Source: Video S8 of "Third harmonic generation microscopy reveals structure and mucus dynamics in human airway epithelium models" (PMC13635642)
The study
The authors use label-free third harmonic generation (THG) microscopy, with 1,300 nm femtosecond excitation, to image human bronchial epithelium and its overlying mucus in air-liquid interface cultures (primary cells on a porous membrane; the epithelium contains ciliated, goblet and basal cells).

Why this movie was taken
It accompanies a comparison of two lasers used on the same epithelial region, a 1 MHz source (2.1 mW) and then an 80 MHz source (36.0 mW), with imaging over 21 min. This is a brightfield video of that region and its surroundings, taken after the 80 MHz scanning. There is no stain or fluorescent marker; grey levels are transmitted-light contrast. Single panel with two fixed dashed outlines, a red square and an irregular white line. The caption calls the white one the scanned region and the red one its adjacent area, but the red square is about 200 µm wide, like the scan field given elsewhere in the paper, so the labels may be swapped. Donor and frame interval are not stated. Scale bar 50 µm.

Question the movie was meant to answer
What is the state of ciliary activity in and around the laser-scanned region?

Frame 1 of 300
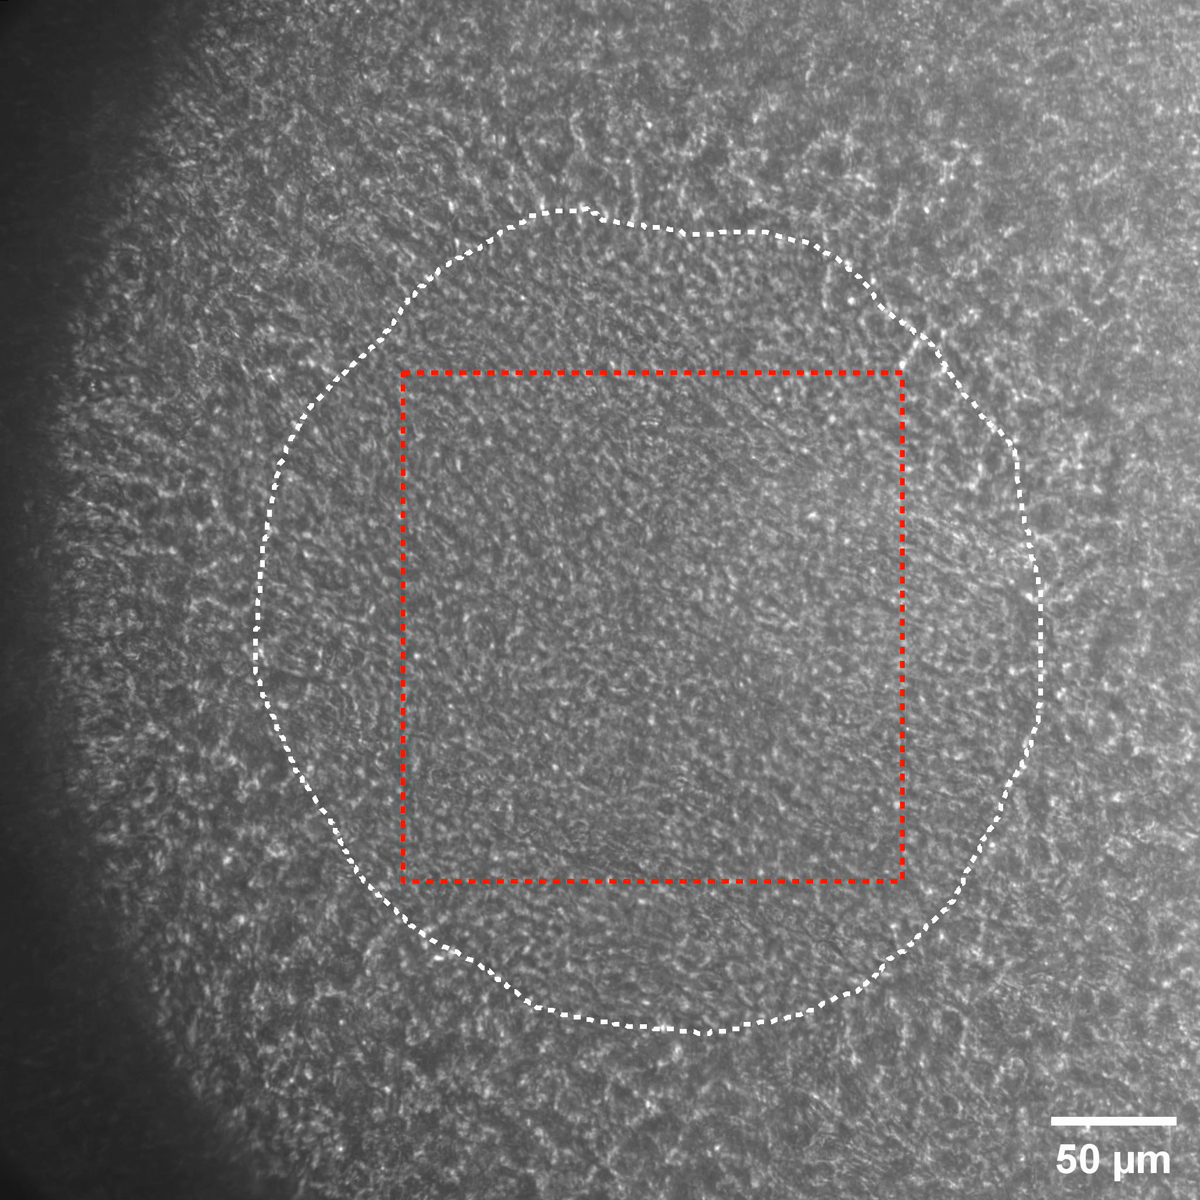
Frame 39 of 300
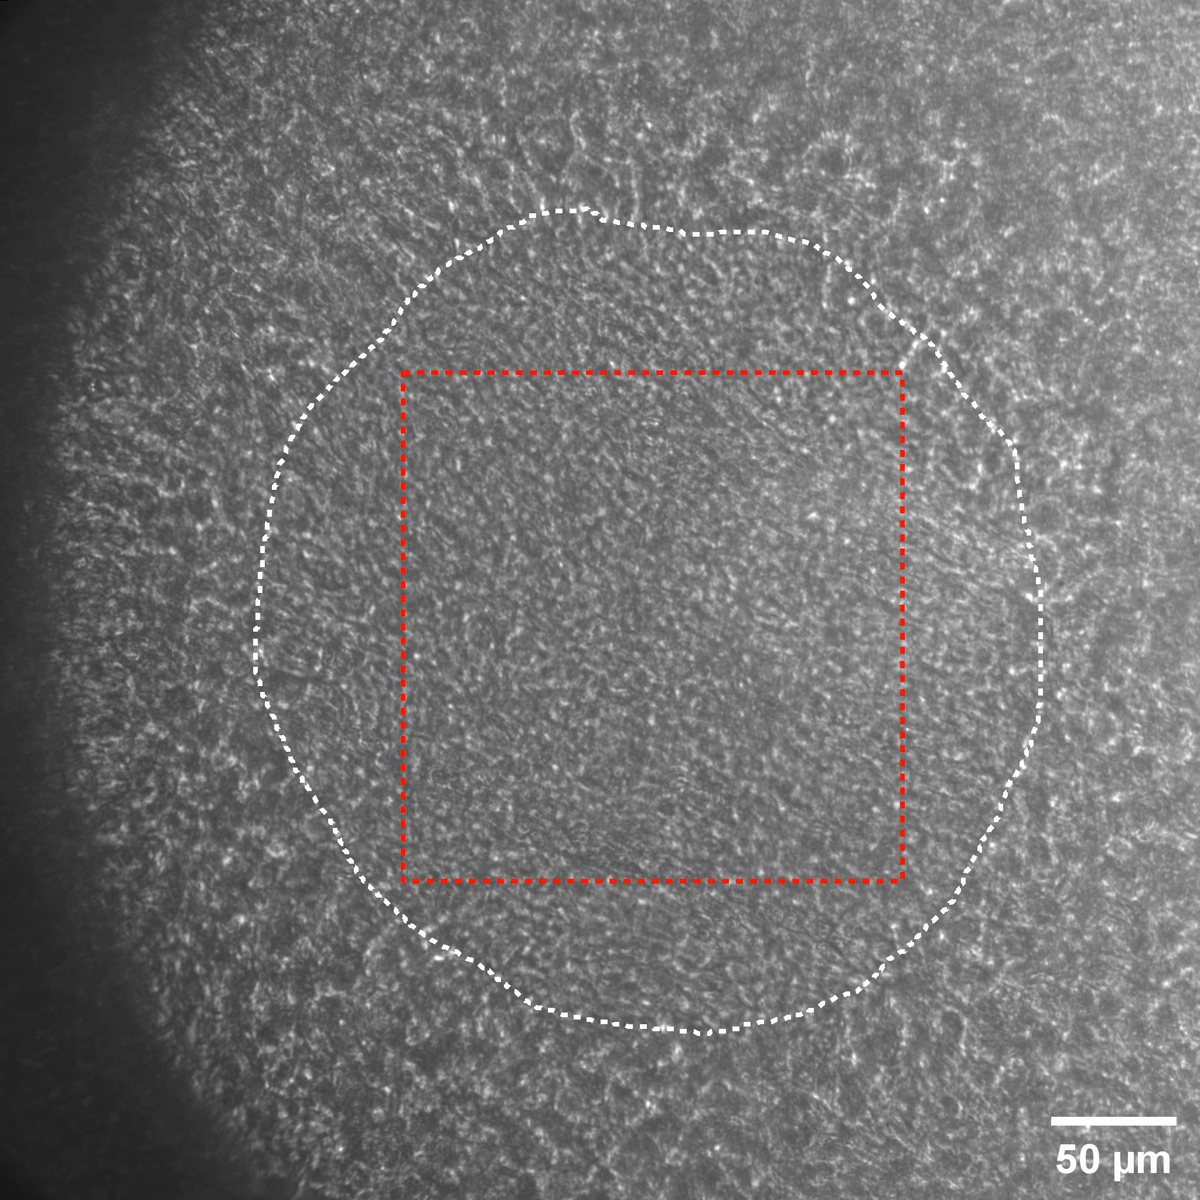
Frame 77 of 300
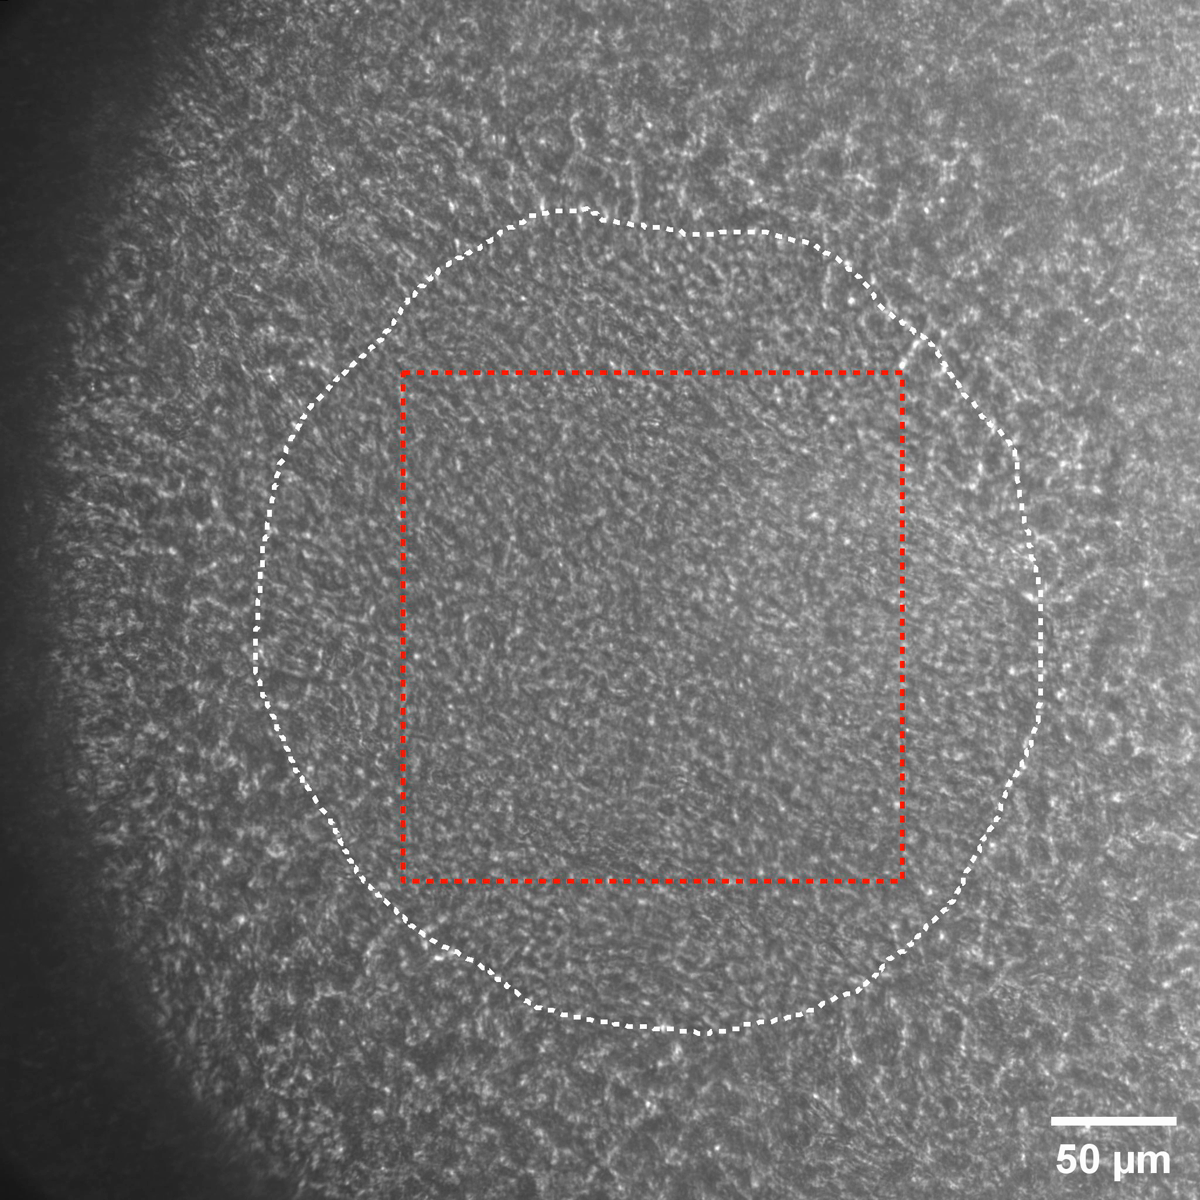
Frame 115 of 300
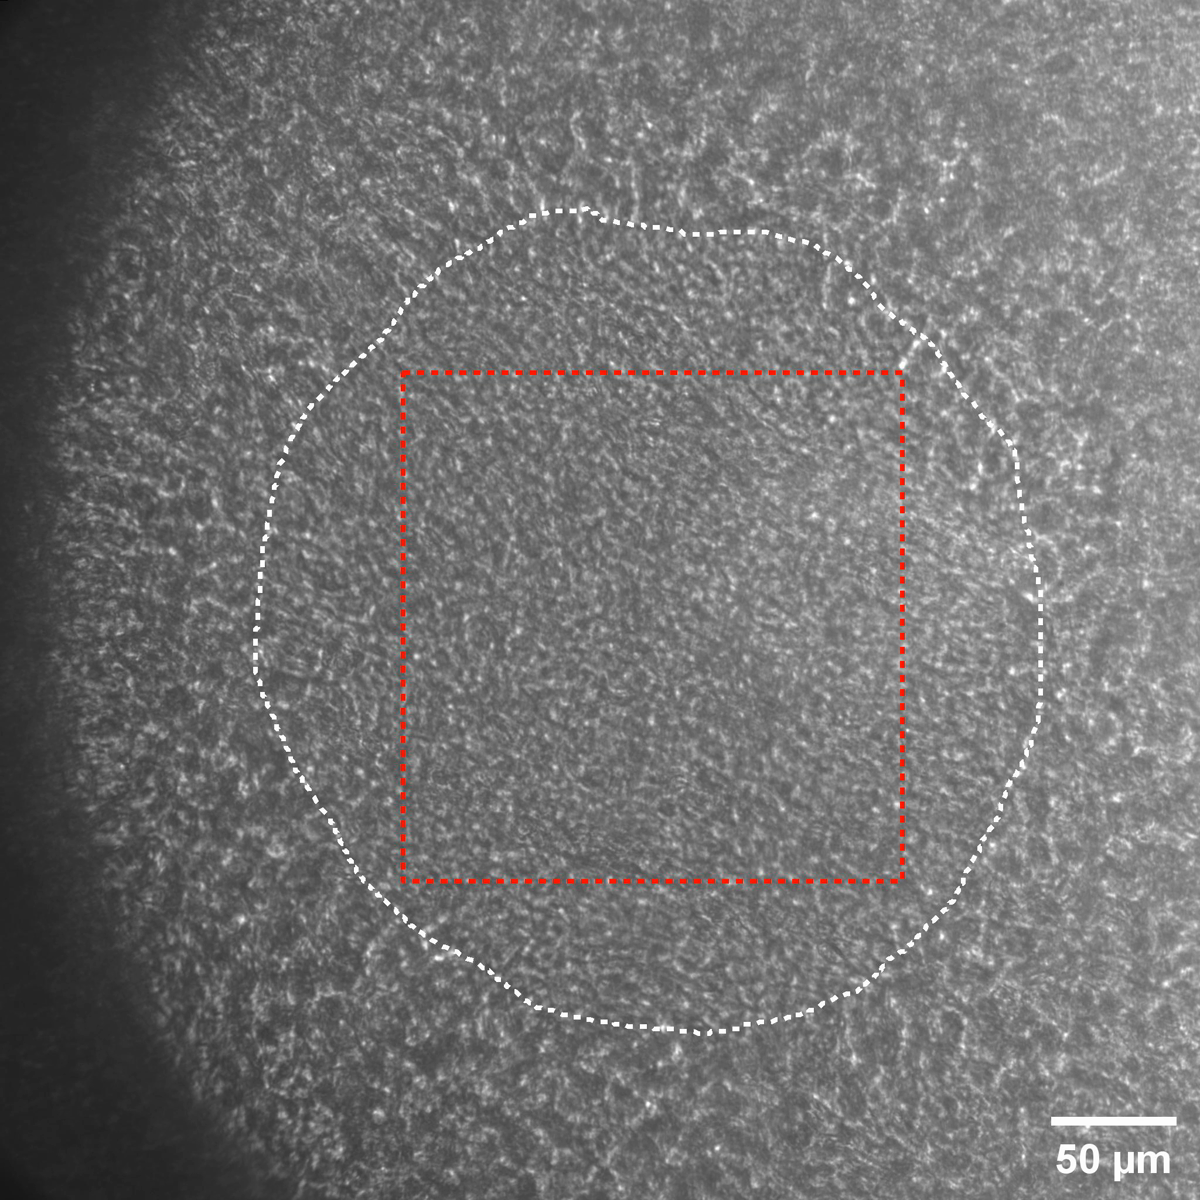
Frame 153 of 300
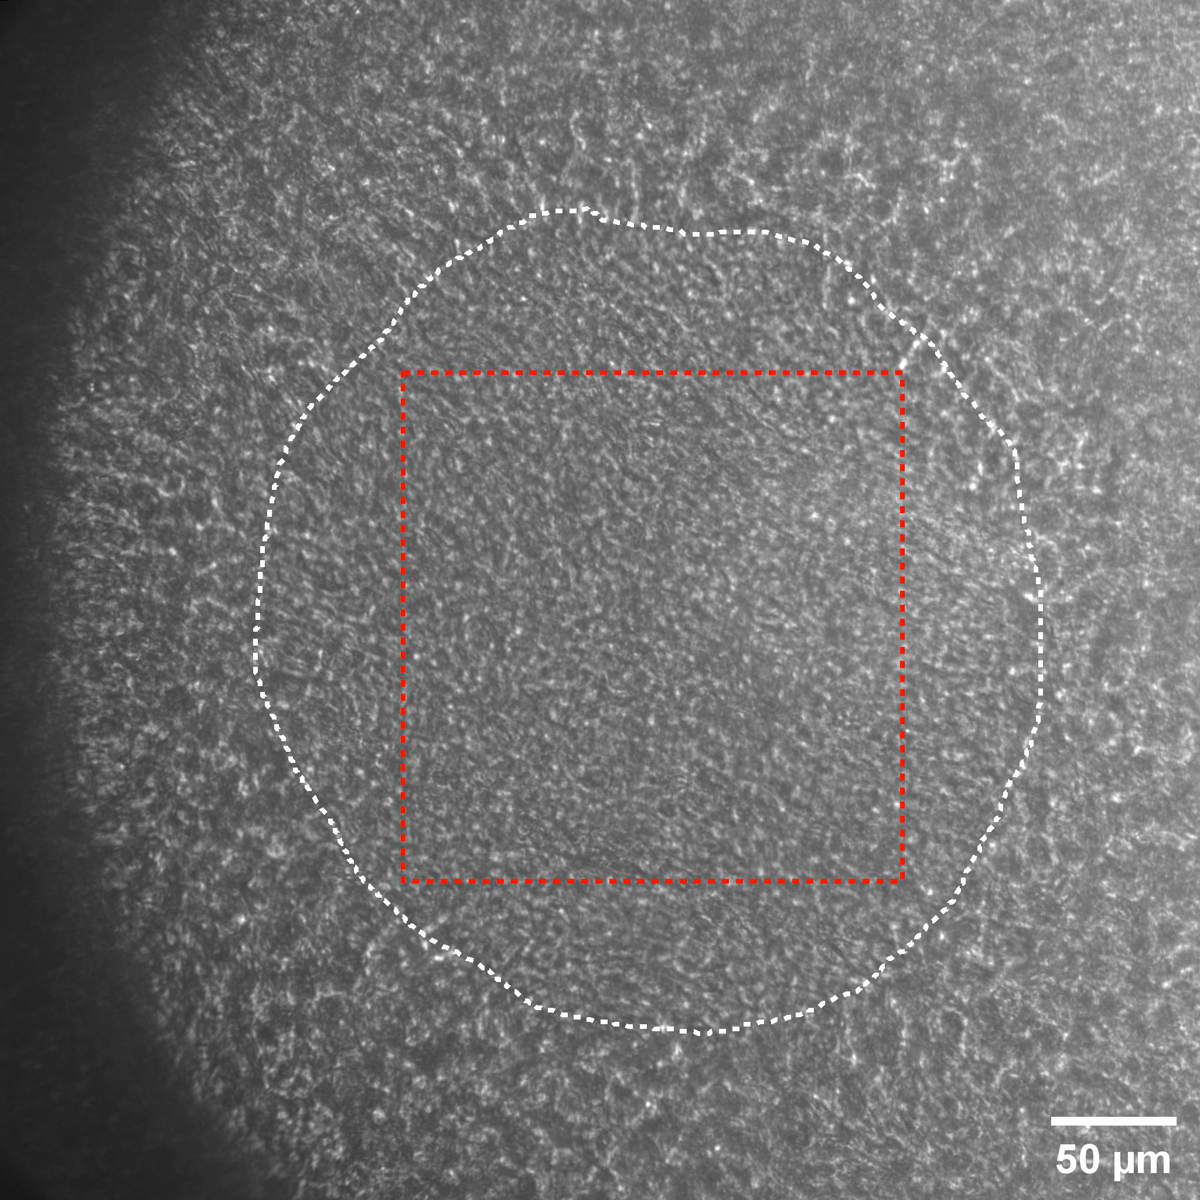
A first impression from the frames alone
Motility is lost in a nearly round patch around a square field, reaching about 60 µm past its sides but only 10–20 µm past its corners. Seen: the outer outline stands about 57–66 µm beyond the middle of each side of the square but only about 10–20 µm beyond its corners, so it nearly circumscribes the square. This corrects note 0, which gave a 60 µm margin on every side. Per the notes, beating resumes close to this line above, to the right and at the upper left. Inference: if the square was the scanned field, direct photodamage should leave a square footprint, and an effect passed from cell to cell over a fixed distance should leave a square with rounded corners. A near-circle suits a smooth field, such as temperature, water loss or a diffusing solute, crossing a threshold. The outline was drawn by hand and its label may be swapped with the square's.

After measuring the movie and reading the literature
Still cilia beyond laser square; patch not round
After laser scanning, airway cilia were still inside the marked square and well outside it, but the measured still patch follows the drawn near-circle only along its top and right and runs far past it at the lower left, so its shape does not show what stopped the cilia.

What is missing comes first. No motility movie before the scan, no unscanned control and no other scan shape exist, so the cause cannot be tested. The shape test that could be run on the whole edge went against the near-circle claim.

Cilia are still across the red square and well beyond it. Fast brightness change is about eight times weaker in the square than above the patch (0.39 against 2.98), in all four time windows (overlap 0.95). Brightness and drift do not explain this.

The first reader measured the drawn white line correctly: about 54-58 µm beyond the sides of the square, 11-20 µm beyond its corners. But the line is only partly the motility edge. In 12 of 24 directions the measured edge lies within 15 µm of it; in 6 it lies more than 25 µm beyond, and in 3 the still area reaches the frame edge. At the lower left, cilia are still 103-126 µm beyond the square. The still area is at least 1.24 x 10^5 µm², against 7.9 x 10^4 µm² inside the line. At the right the exact edge shifts with the threshold, by over 40 µm in one direction.

Along the top and right (12 directions) the edge is rounded: a centred circle misses by 8.5 µm rms, a fixed-distance spread by 16.4 and a larger square by 20.8. Smooth-field models fit no better than the circle (8.5-9.3 µm for long-range fields). Over all 21 directions with a crossing, every model fails (28.7-33.7 µm). The rounding mildly disfavours a square footprint in that half, and the shape identifies no carrier.

The likely cause, by inference, is heating and drying. In Video S7, 80 MHz scanning destroys the epithelial pattern within minutes and collapses the mucus, and the earlier 1 MHz scanning does not. The lower-left lobe may have been still already.

The paper already reports no beating in the scanned region and nearby area and proposes evaporation. Its Fig. S6 and Fig. S7 show no motility map; the stated 200 µm field supports swapped labels. The nearest other paper opened maps lost ciliary motion at a scalpel wound in frog embryos. What is left as new is one measured, lopsided edge.

One minor lead: beating cells nearest the edge show more scattered frequencies than those further out, with true frequencies unknown. Motility maps before and after scanning squares and long rectangles, at a known frame rate, would decide the question.

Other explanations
1) Some still tissue was there before scanning. For: no pre-scan motility movie; the lobe reaches the frame edge and its coarse texture is not reduced. Against: patch encloses the square; under 1 MHz mucus features in Video S7 do not correlate from frame to frame while the epithelium does (0.87-0.90), which fits moving mucus but also fits noise. About 0.1 for the whole patch, about 0.4 for the lobe.
2) Fixed-distance cell-to-cell spread (calcium, ATP). Against: rms 16.4 µm against 8.5 in the rounded half. A signal that itself diffuses is not excluded. About 0.15.
3) Dried mucus sheet pinning the cilia. For: thin bright sheet at 21 min in S7, and it could be irregular. Against: not measured outside the field. A form of the best explanation; about 0.3 as direct cause.
4) The outer line is the scanned area, as the caption says. Against: it is about 316 µm wide and rounded, while the stated field is 200 x 200 µm. About 0.05.
5) Artefact of vignetting, drift or low contrast. Against: matched brightness, small drift, same edge in four windows. About 0.03 for the patch as a whole, but the exact edge at the right is threshold-dependent.

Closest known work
Nearest: PMC13635642 (source; opened): same movie, same arrest in and near the scan, same drying idea. Left as new: only the measured, lopsided edge in one patch, and the lobe outside the drawn line.
Nearest other paper: PMC5678121 (opened): lack of speckle variance marks a scalpel wound of about 0.4 x 0.4 mm in Xenopus embryo skin (7 embryos), and CaCl2 deciliation there and in mouse trachea. Same: temporal-variance mapping of lost ciliary motion at a focal injury. Differs: mechanical or chemical injury, imaged before and after, no laser, and in what I read no arrest beyond the wound.
PMC10939229 (opened in passages): photodamage in multiharmonic femtosecond imaging; no cilia. PMC10392678 (opened in passages): evaporation theory for airway mucus and cilia; no laser. PMC13672628 (opened in passages): video maps of beat frequency in ALI cultures; no damage. PMC6662900 (search opening only): modelled heat damage by a moving laser.
Ten searches showed no map of ciliary arrest around a multiphoton scan field; this is a limited search.

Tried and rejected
Temporal standard deviation: dominated by slow drift, hides the patch. Texture boundary with dashed lines masked: no clean closed circle. Diffusion as the cause from shape: its best fits (8.5-9.3 µm) only equal a plain centred circle (8.5 µm) in 12 directions, and fail (about 29 µm) over all 21. Its predicted corner margins for a 60 µm side (22-29 µm for long-range models, 40-47 µm for short-range) miss the measured 11 µm at the top-right corner and 103 µm at the lower left. Concentric beat-frequency gradient beyond the rim: domains run diagonally, not clearly concentric, direction ambiguous near Nyquist. Time of mucus arrest from Video S7: side view too noisy and the layer moves in height. First script ran out of memory and was redone. My first draft miscounted the searches (nine, not ten, at that time).

